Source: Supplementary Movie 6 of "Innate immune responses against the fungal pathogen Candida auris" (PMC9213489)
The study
The authors compare how two yeasts that infect people, Candida auris (strain BJCA001) and Candida albicans (strain SC5314), interact with host cells in culture and in mice. The culture work includes human epithelial and endothelial cell lines as well as macrophages and neutrophils.

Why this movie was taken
It is one of a set of paired recordings in which each fungus is filmed with the same host cell line. Here live C. albicans is co-incubated with HUVEC, a human umbilical vein endothelial cell line; the partner movie shows C. auris with the same line. It is a single greyscale transmitted-light view with no fluorescent marker, clock or scale bar visible in the frames supplied. The recording covers 5 h in 300 frames, about 1 min apart (20 frames per second; 1 s of video is 20 min of real time). The methods give 63x or 100x magnification; which was used here is not stated, nor is the yeast-to-cell ratio for this movie.

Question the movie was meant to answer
How do the fungal cells and the endothelial cells behave and interact during 5 h together, and are any fungal cells taken up?

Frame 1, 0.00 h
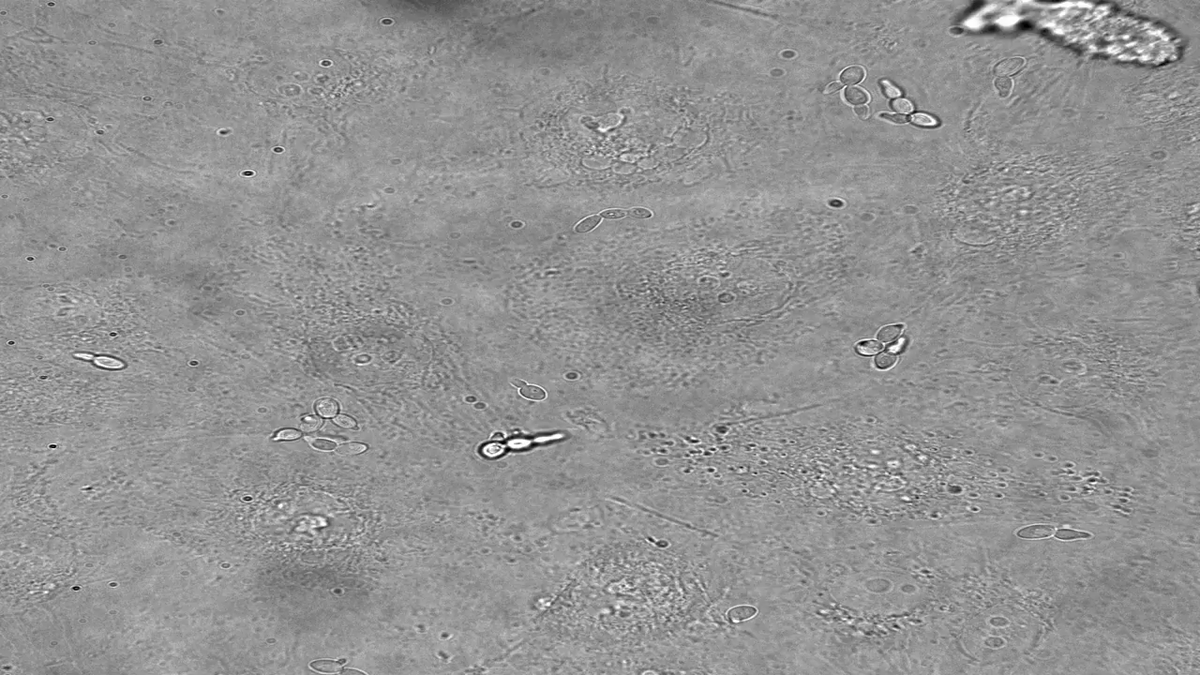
The system pairs an endothelial sheet, the lining a bloodborne fungus must cross to leave a vessel, with a yeast that can change shape. HUVECs are not professional phagocytes, but in other work endothelial cells engulf *C. albicans* hyphae when fungal Als3 and Ssa1 bind N-cadherin (PMC2978716). Warmth and serum normally drive the yeast to form hyphae through cAMP-PKA signalling and Efg1, exposing such adhesins and allowing polarised tip growth to push against or into host cells. The movie tests whether filamentation, contact and uptake follow within 5 h.

At the start the endothelial cells are mostly well spread and so thin that their borders are hard to follow; organelle granules cluster around pale nuclei, some with visible nucleoli, and faint straight lines are probably stress fibres or cell edges. Two granular cells already contain clear, rounded bodies, probably vacuoles, before any hypha exists. One cell near the top edge is contracted, bright and granular, so it is probably stressed or dying, too early to blame on the fungus. The fungi are scattered singly and in small groups of ovoid cells joined to their buds. Several carry narrow or elongated projections, which may be early germ tubes or simply long buds. Yeasts overlie or adjoin host cells, but none is clearly internalised, and overlap in transmitted light cannot show uptake.

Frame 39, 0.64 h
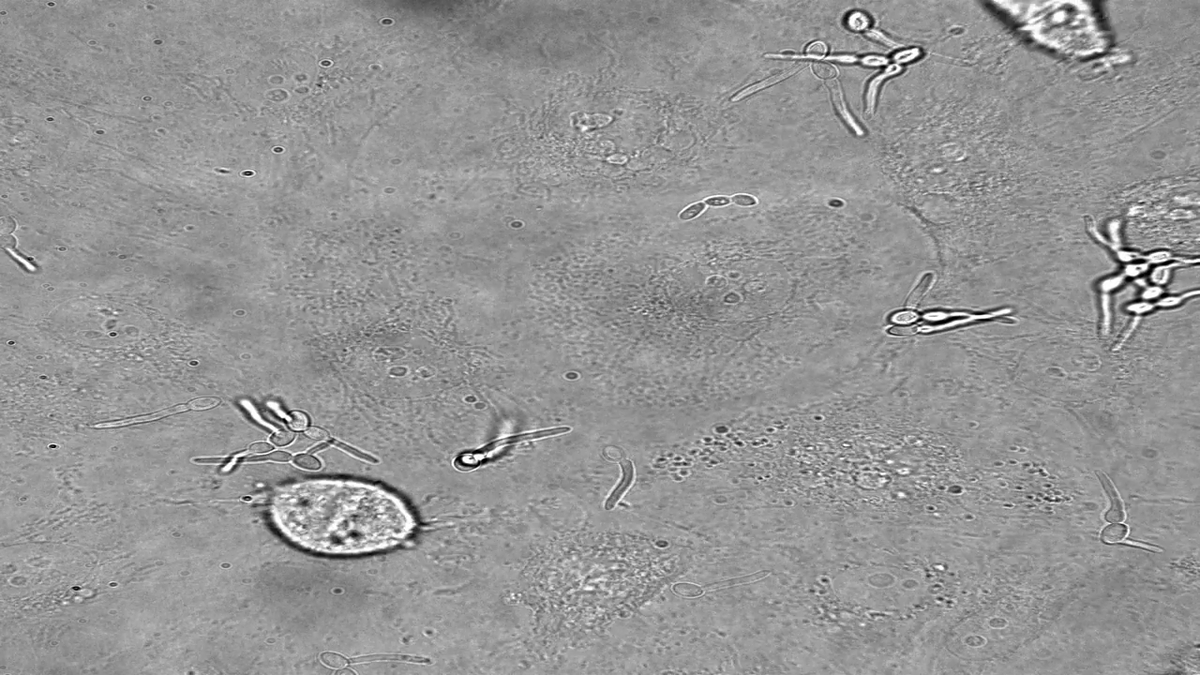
Nearly all the *C. albicans* cells have switched to filamentous growth within 40 min, so several of the early projections were indeed germ tubes. Mother cells and their buds send out narrow tubes that lengthen steadily to several cell lengths, while the ovoid bodies change little, as expected if secretion and wall synthesis are focused at the tips (a Spitzenkörper and actin cables in other work). A clump of yeasts drifts in at the right-hand margin within the first few minutes, comes to rest by about 0.25 h and then germinates in place. One three-cell chain still lacks obvious tubes and shifts position, so it is probably only loosely attached. Tubes point in various directions, some out of focus, so no homing toward host cells is evident.

One spread endothelial cell abruptly retracts between 0.32 and 0.42 h into a thick, bright lens, leaving thin retraction fibres at its ends, then holds that shape. Actomyosin contraction with partial loss of adhesion would explain this; entry into mitosis or injury could trigger it. A fungal cluster lies beside it, but causation is unproven. Most neighbours remain spread, and no uptake is demonstrable.

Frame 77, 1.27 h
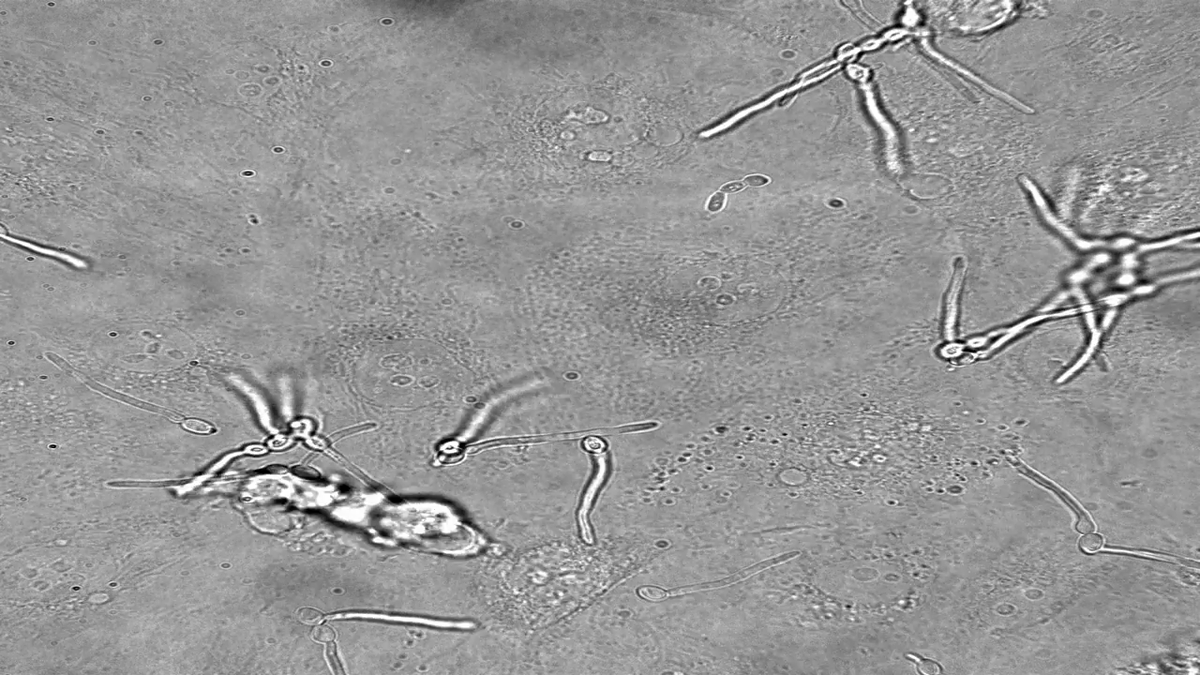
The retracted endothelial cell proves to have been dividing, so its earlier rounding is best read as mitotic entry rather than fungal injury. Its chromosomes align as a sharp metaphase plate by 0.85 h, separate into two sets by 0.95 h, and a cleavage furrow pinches the elongated cell into two lobes by 1.05 h. Spindle forces and then an actomyosin ring would drive this sequence. By 1.17 h the daughters are bright, irregular and blebbing. Cortical blebs are common during cytokinesis, but the daughters have not respread by 1.27 h, so stress remains possible. Hyphae from the adjacent cluster now reach or overlap them without preventing furrowing; uptake is not demonstrable.

*C. albicans* hyphae meanwhile extend steadily, many to roughly one and a half to two times their earlier length, consistent with continued tip-directed growth. Some rise out of focus, growing away from the endothelial layer. The three-cell chain still has no hyphae and keeps shifting, while most neighbouring endothelial cells remain spread.

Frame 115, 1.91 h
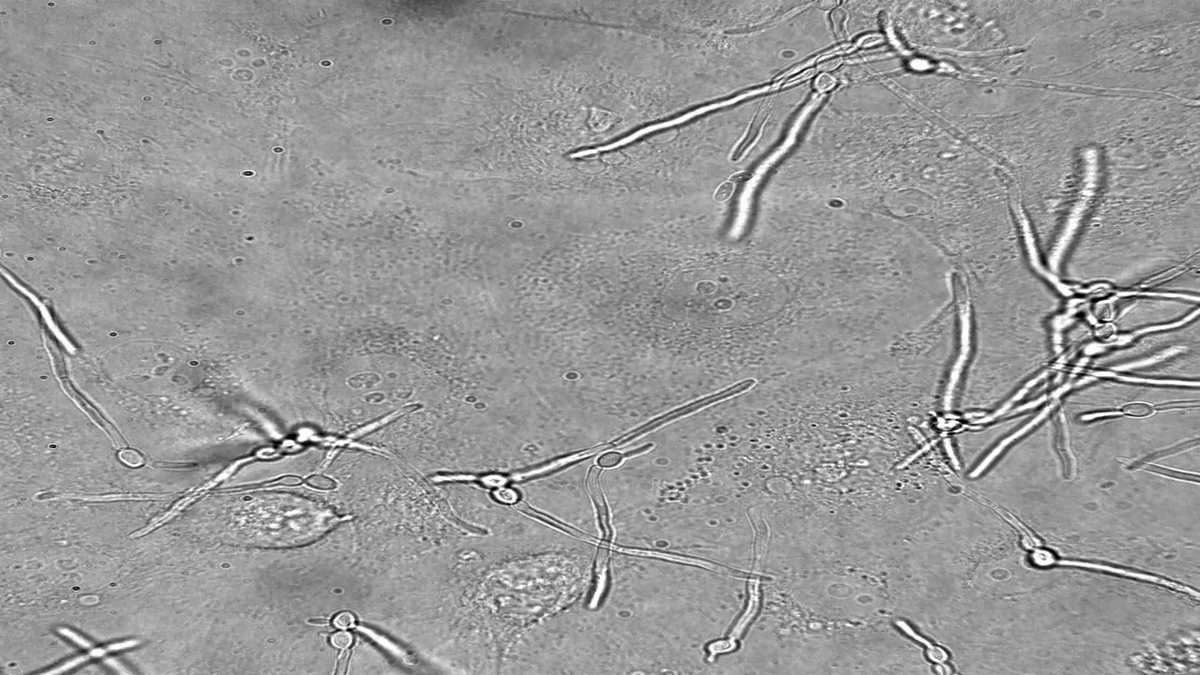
The endothelial daughters complete their exit from mitosis, so the earlier stress reading is now unlikely. Blebbing gives way to smoother outlines by 1.49 h. One daughter then flattens until its edges are hard to follow by 1.69 h, while its sister stays thick longer and thins into a tapered, granular cell by 1.91 h. Falling cortical tension and new adhesions would explain this, and it happens with hyphae touching or overlapping both cells. The contracted cell near the top has also flattened, weakening the suggestion that it was dying.

*C. albicans* keeps extending its hyphae, and some mother cells send out second tubes, one from the pole opposite its first, so polarity sites are being set up anew. Several filaments also pivot; one that rose out of focus swings down toward the cell layer between 1.37 and 1.49 h, too fast for growth and probably passive tipping. The three-cell chain is now partly hidden by a hypha. Hyphae cross endothelial cells, but uptake remains unproven.

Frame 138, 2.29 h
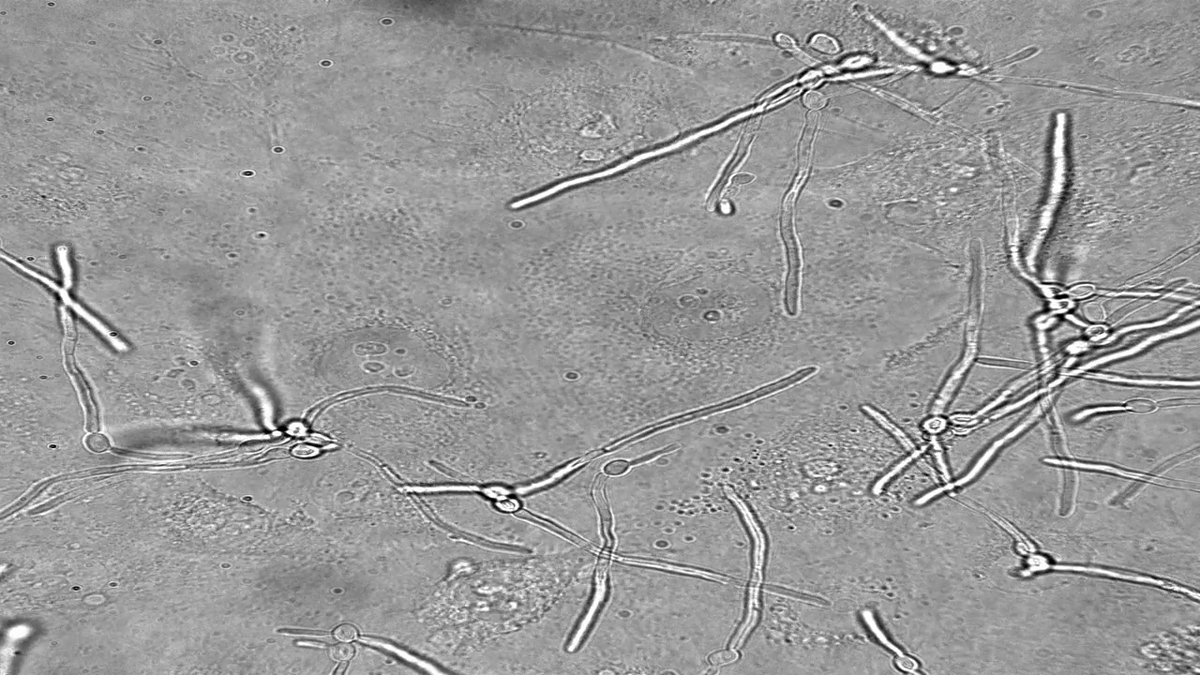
The *C. albicans* hyphae are still extending from their tips, with no sign that contact with the endothelium stops them. Several long filaments add roughly two mother-cell lengths in under 25 min, and one mother-bud pair near the bottom extends two short tubes on the side away from its main filament, so new polarity sites are still being used. Other changes are passive: one thick, defocused hypha settles into the endothelial plane by about 2.04 h, while the left cluster rotates and tilts another filament out of focus. One hypha from that cluster now curves along the border of an endothelial nucleus. Contact guidance or buckling against resistance could bend it, but neither is proven.

The thick granular endothelial cell beside this cluster, probably the slower daughter, flattens most between 1.91 and 2.11 h, consistent with continued respreading. Another granular cell stays compact, with a small rounded bleb. Neighbours keep distinct nuclei and nucleoli despite overlying hyphae, so there is no obvious widespread injury yet, and no demonstrable uptake.

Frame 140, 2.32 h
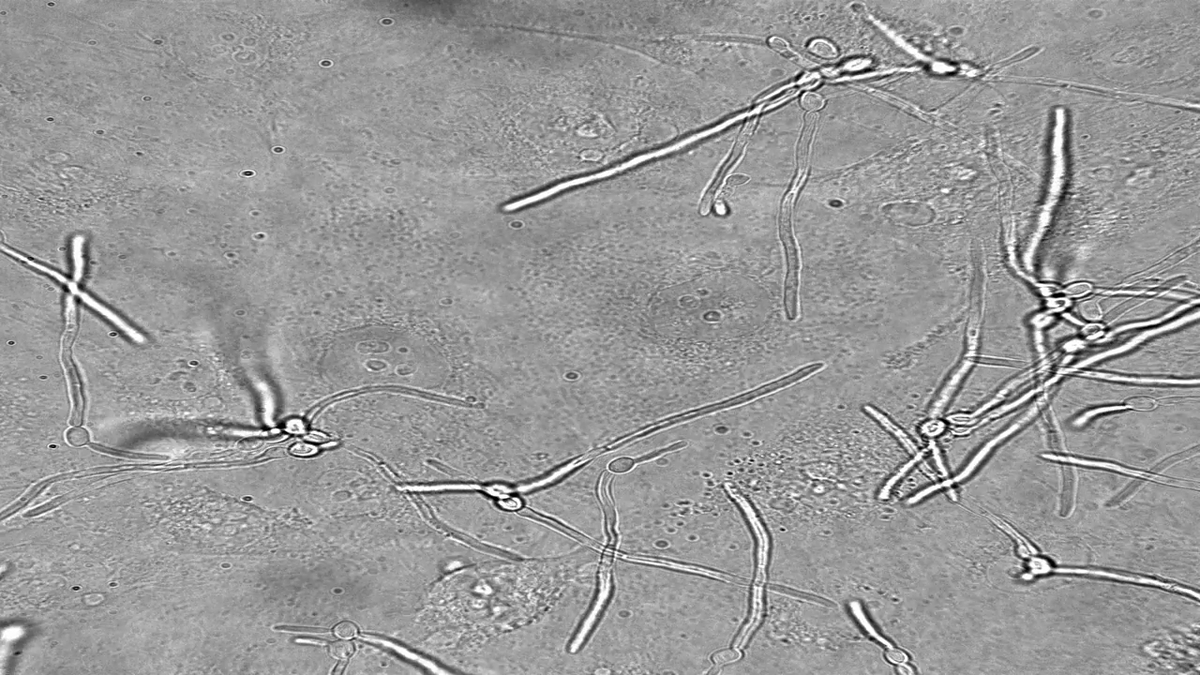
Little changes in about two minutes. *C. albicans* tips continue their slow polarised extension: several long hyphae in the middle and upper part of the layer end only slightly farther out, at the limit of what so short an interval can resolve. The larger displacement is passive. At the left, one mother cell swings one way while the tip of its hypha swings the other, and the filament crossing it slides along with it, too fast for wall growth. This suggests that these fungi are still weakly anchored to the endothelium. The swing also leaves a second thin tube from that mother cell in clearer view; it was probably there before, hidden under a defocused hypha.

The endothelial cells stay spread, with nuclei and nucleoli intact. Granules in the cell beside the central hyphae shift position, consistent with ordinary organelle movement, with no clear gathering at a fungal tip. A dark band crosses this cell at 2.31 h and is gone by 2.32 h, probably out-of-focus material drifting overhead rather than a cell response. Uptake remains undemonstrated.

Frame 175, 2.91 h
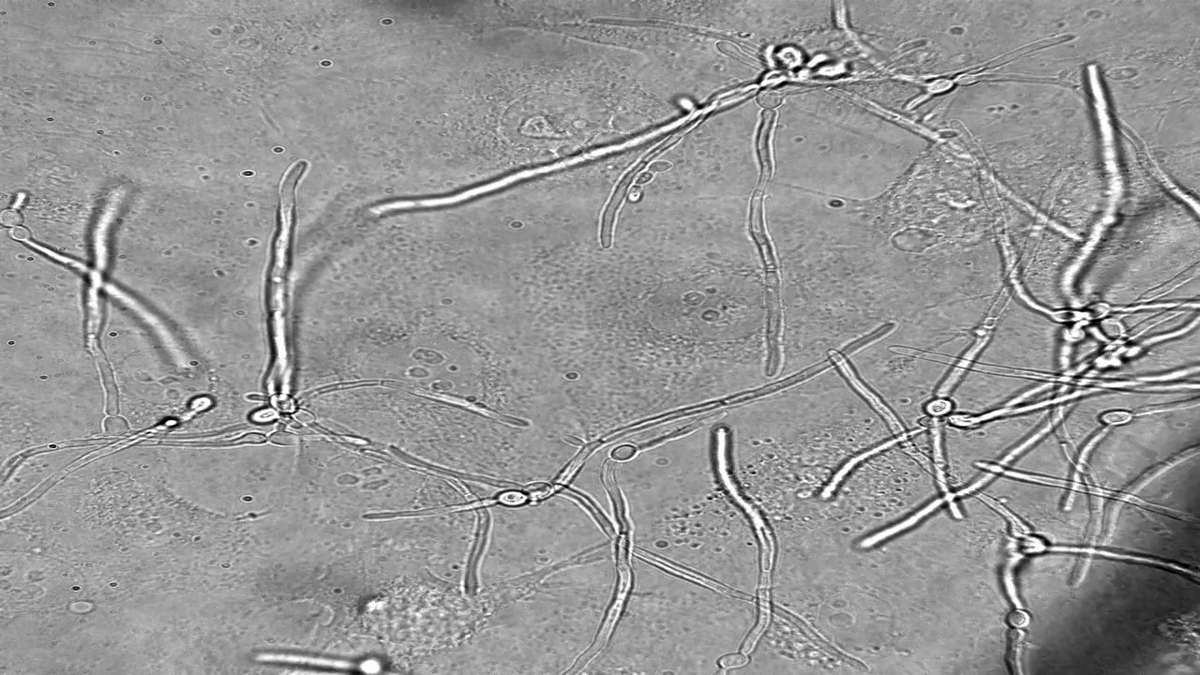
*C. albicans* keeps growing at its tips without obvious pauses. Hyphae, free or crossing endothelial cells, each gain about two to three mother-cell lengths in 35 min, and one that passes over the edge of an endothelial nucleus advances steadily before and after it, so contact does not obviously slow them. From about 2.61 h a small knob appears partway along the longest upper hypha, probably a lateral branch or bud marking a new polarity site behind the tip.

Large displacements remain passive. The left cluster's defocused filaments swing into a new orientation between 2.32 and 2.42 h. Between 2.42 and 2.53 h a loose hypha-bearing cell shifts beside the lower-right cluster and stays there. Fungal adhesins such as Als proteins could hold it, although entanglement would suffice.

One granular endothelial cell beneath the upper-right hyphae gains a sharper edge and thicker appearance by 2.91 h, suggesting partial retraction of unproven cause. The oval clear body it has carried since the first minutes is still there, so that structure is not a product of the retraction. A reoriented hypha now ends at the edge of the lower compact cell, without a visible engulfing cup. Most neighbours stay spread, and uptake remains undemonstrated; drifting out-of-focus material hides the lower-right corner.

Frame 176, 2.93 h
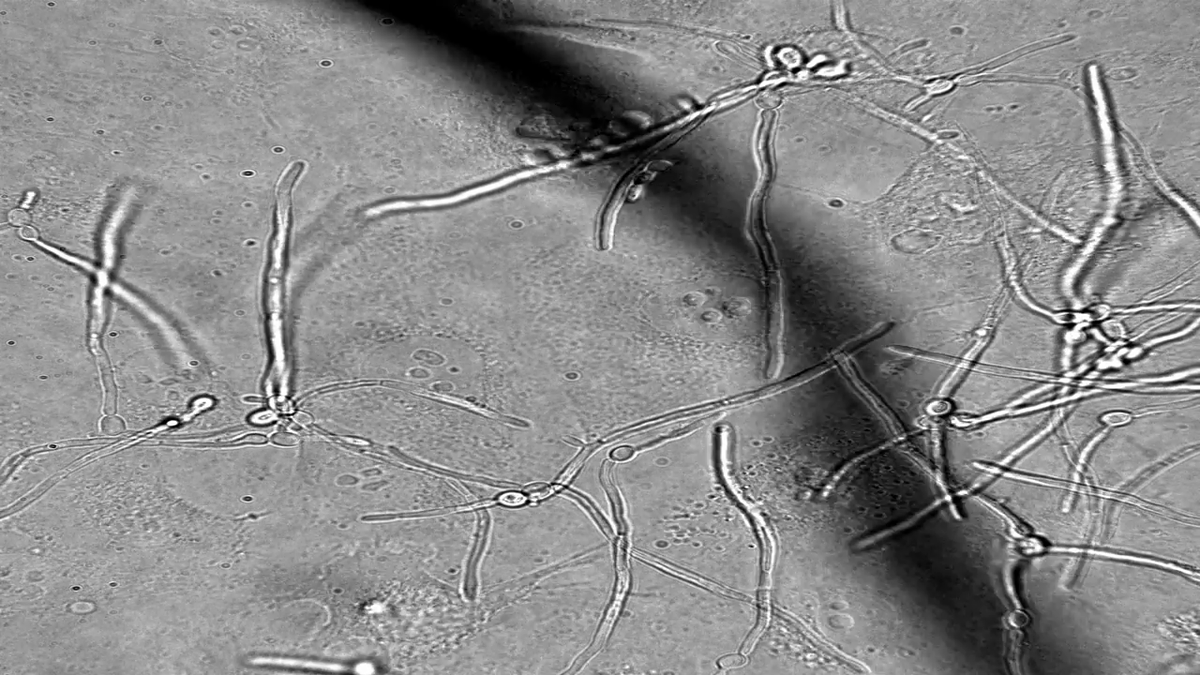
In about a minute the system itself changes very little. *C. albicans* tips advance by no more than a small fraction of a mother-cell length, as the earlier pace predicts. The left-hand mother cell and its crossing hypha shift sideways together, which again looks like passive movement of a weakly anchored filament.

The dark shadow is probably out-of-focus material passing overhead. It leaves the lower-right corner and now crosses the layer diagonally, and the hyphae it uncovers look intact.

Several rounded bodies now stand out along the longest upper hypha. They lie over the granular endothelial cell that this hypha crosses, which has contained round vacuoles from the start, so the uneven light at the shadow's edge is most likely throwing those vacuoles into relief. A minute is in any case too short for *C. albicans* to build a row of buds.

A rounded outline beside the lower compact endothelial cell could be a bleb, which can inflate this fast, but one frame cannot establish it. Uptake remains undemonstrated, and no new endothelial injury is evident.

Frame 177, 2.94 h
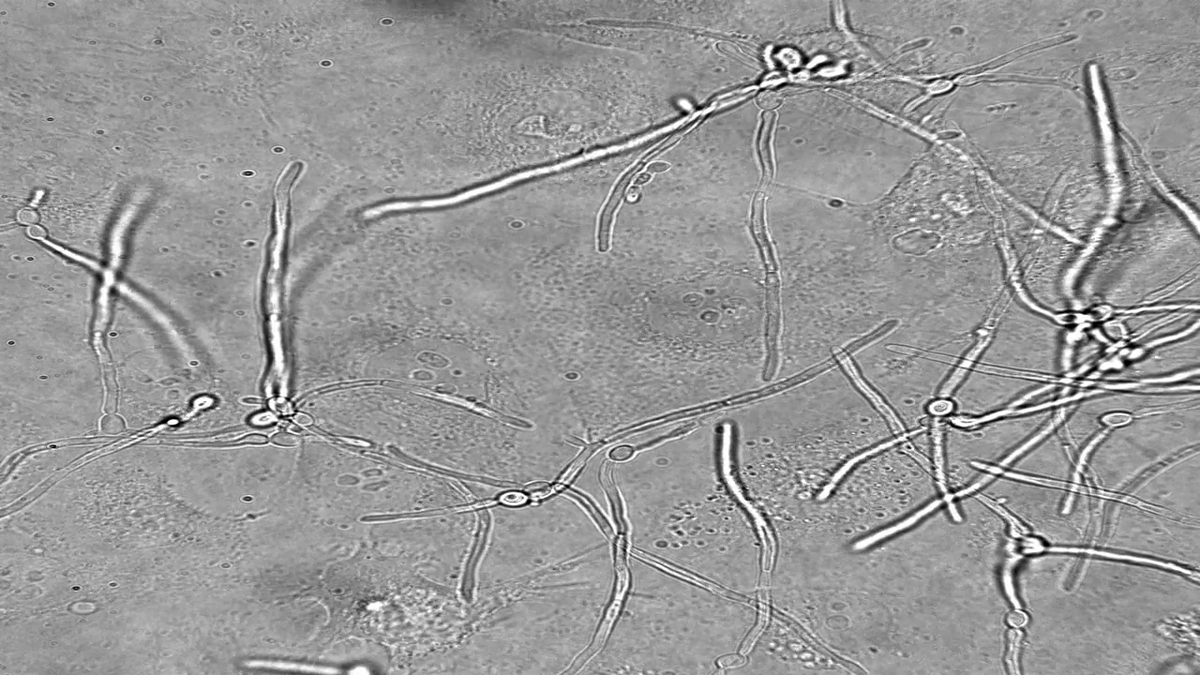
Neither partner visibly changes state in this minute, and *C. albicans* tip advance is too small to resolve. As the overhead shadow clears, the row of rounded bodies along the longest upper hypha loses its relief, leaving only the original knob on the fungus. This rules out a burst of budding and fits vacuoles of the underlying endothelial cell, seen in relief only while the light was uneven. The knob's persistence since about 2.61 h still favours a lateral branch or bud. Beside the neighbouring hypha, the earlier three-cell chain remains ovoid and without hyphae.

The central endothelial cell keeps an oval nucleus, distinct nucleoli and a surrounding band of granules, although a long hypha overlies or adjoins its edge. A fine line across that hypha is probably a septum, which would divide the filament into compartments while growth stays at the tip.

At the left, the mother cell and its crossing hypha shift again, consistent with weak anchorage. Uptake remains undemonstrated.

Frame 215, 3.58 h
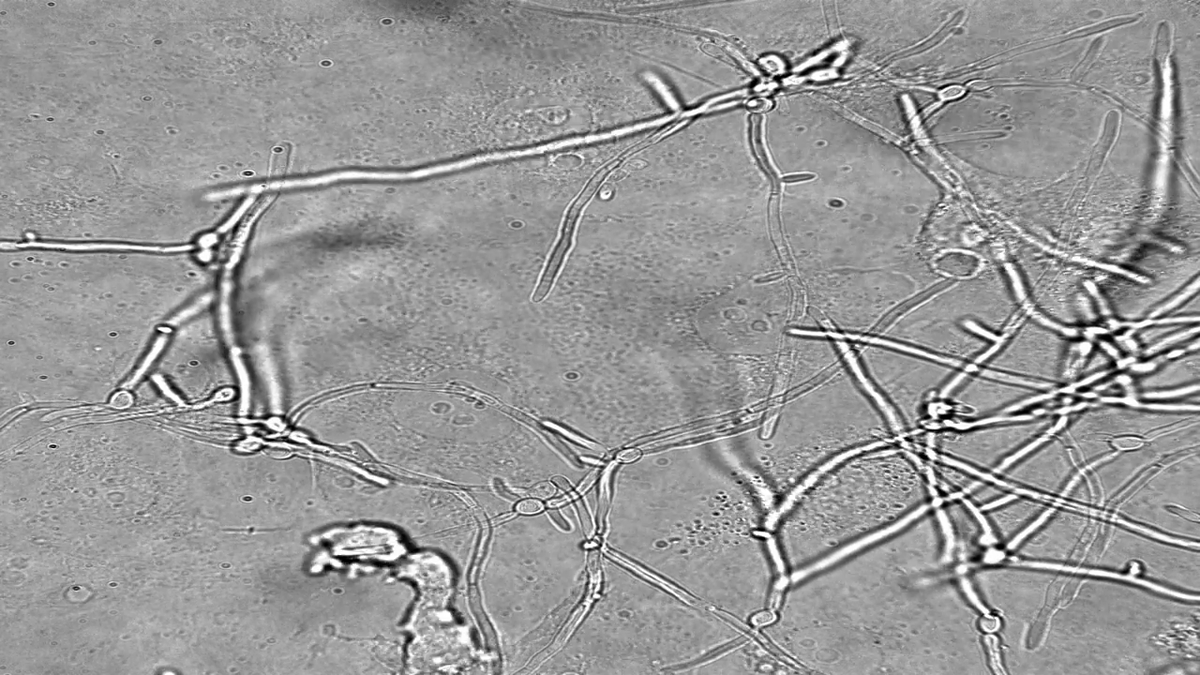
A second endothelial cell has entered mitosis, so the lower compact cell's earlier compactness and possible bleb were probably not fungal injury. It rounds up with a smooth, bright edge by 3.16 h, and a single line consistent with a metaphase plate lies across it through 3.38 h, then breaks up. A hypha crosses the side of its outline meanwhile. It elongates by 3.48 h and by 3.58 h has narrow necks and a strongly blebbing upper lobe. This fits cytokinesis, although separation is incomplete; the first dividing cell blebbed similarly and recovered.

*C. albicans* now branches widely while its tips keep extending, many by about two to three mother-cell lengths. The knob on the longest upper hypha has grown into a true lateral branch, and others appear on neighbouring filaments, so new polarity sites are forming behind the tips. Filaments at the left regroup passively.

The endothelial cell beneath the upper-right hyphae draws in, its margin becoming sharp and concave. Its oval clear body, present since the first minutes and probably a vacuole, now stands out as a sharp ring at the retreating edge, and a hypha growing toward it first touches it at about 3.58 h. Hyphal damage, traction or ordinary contraction could explain the retraction; uptake remains undemonstrated.

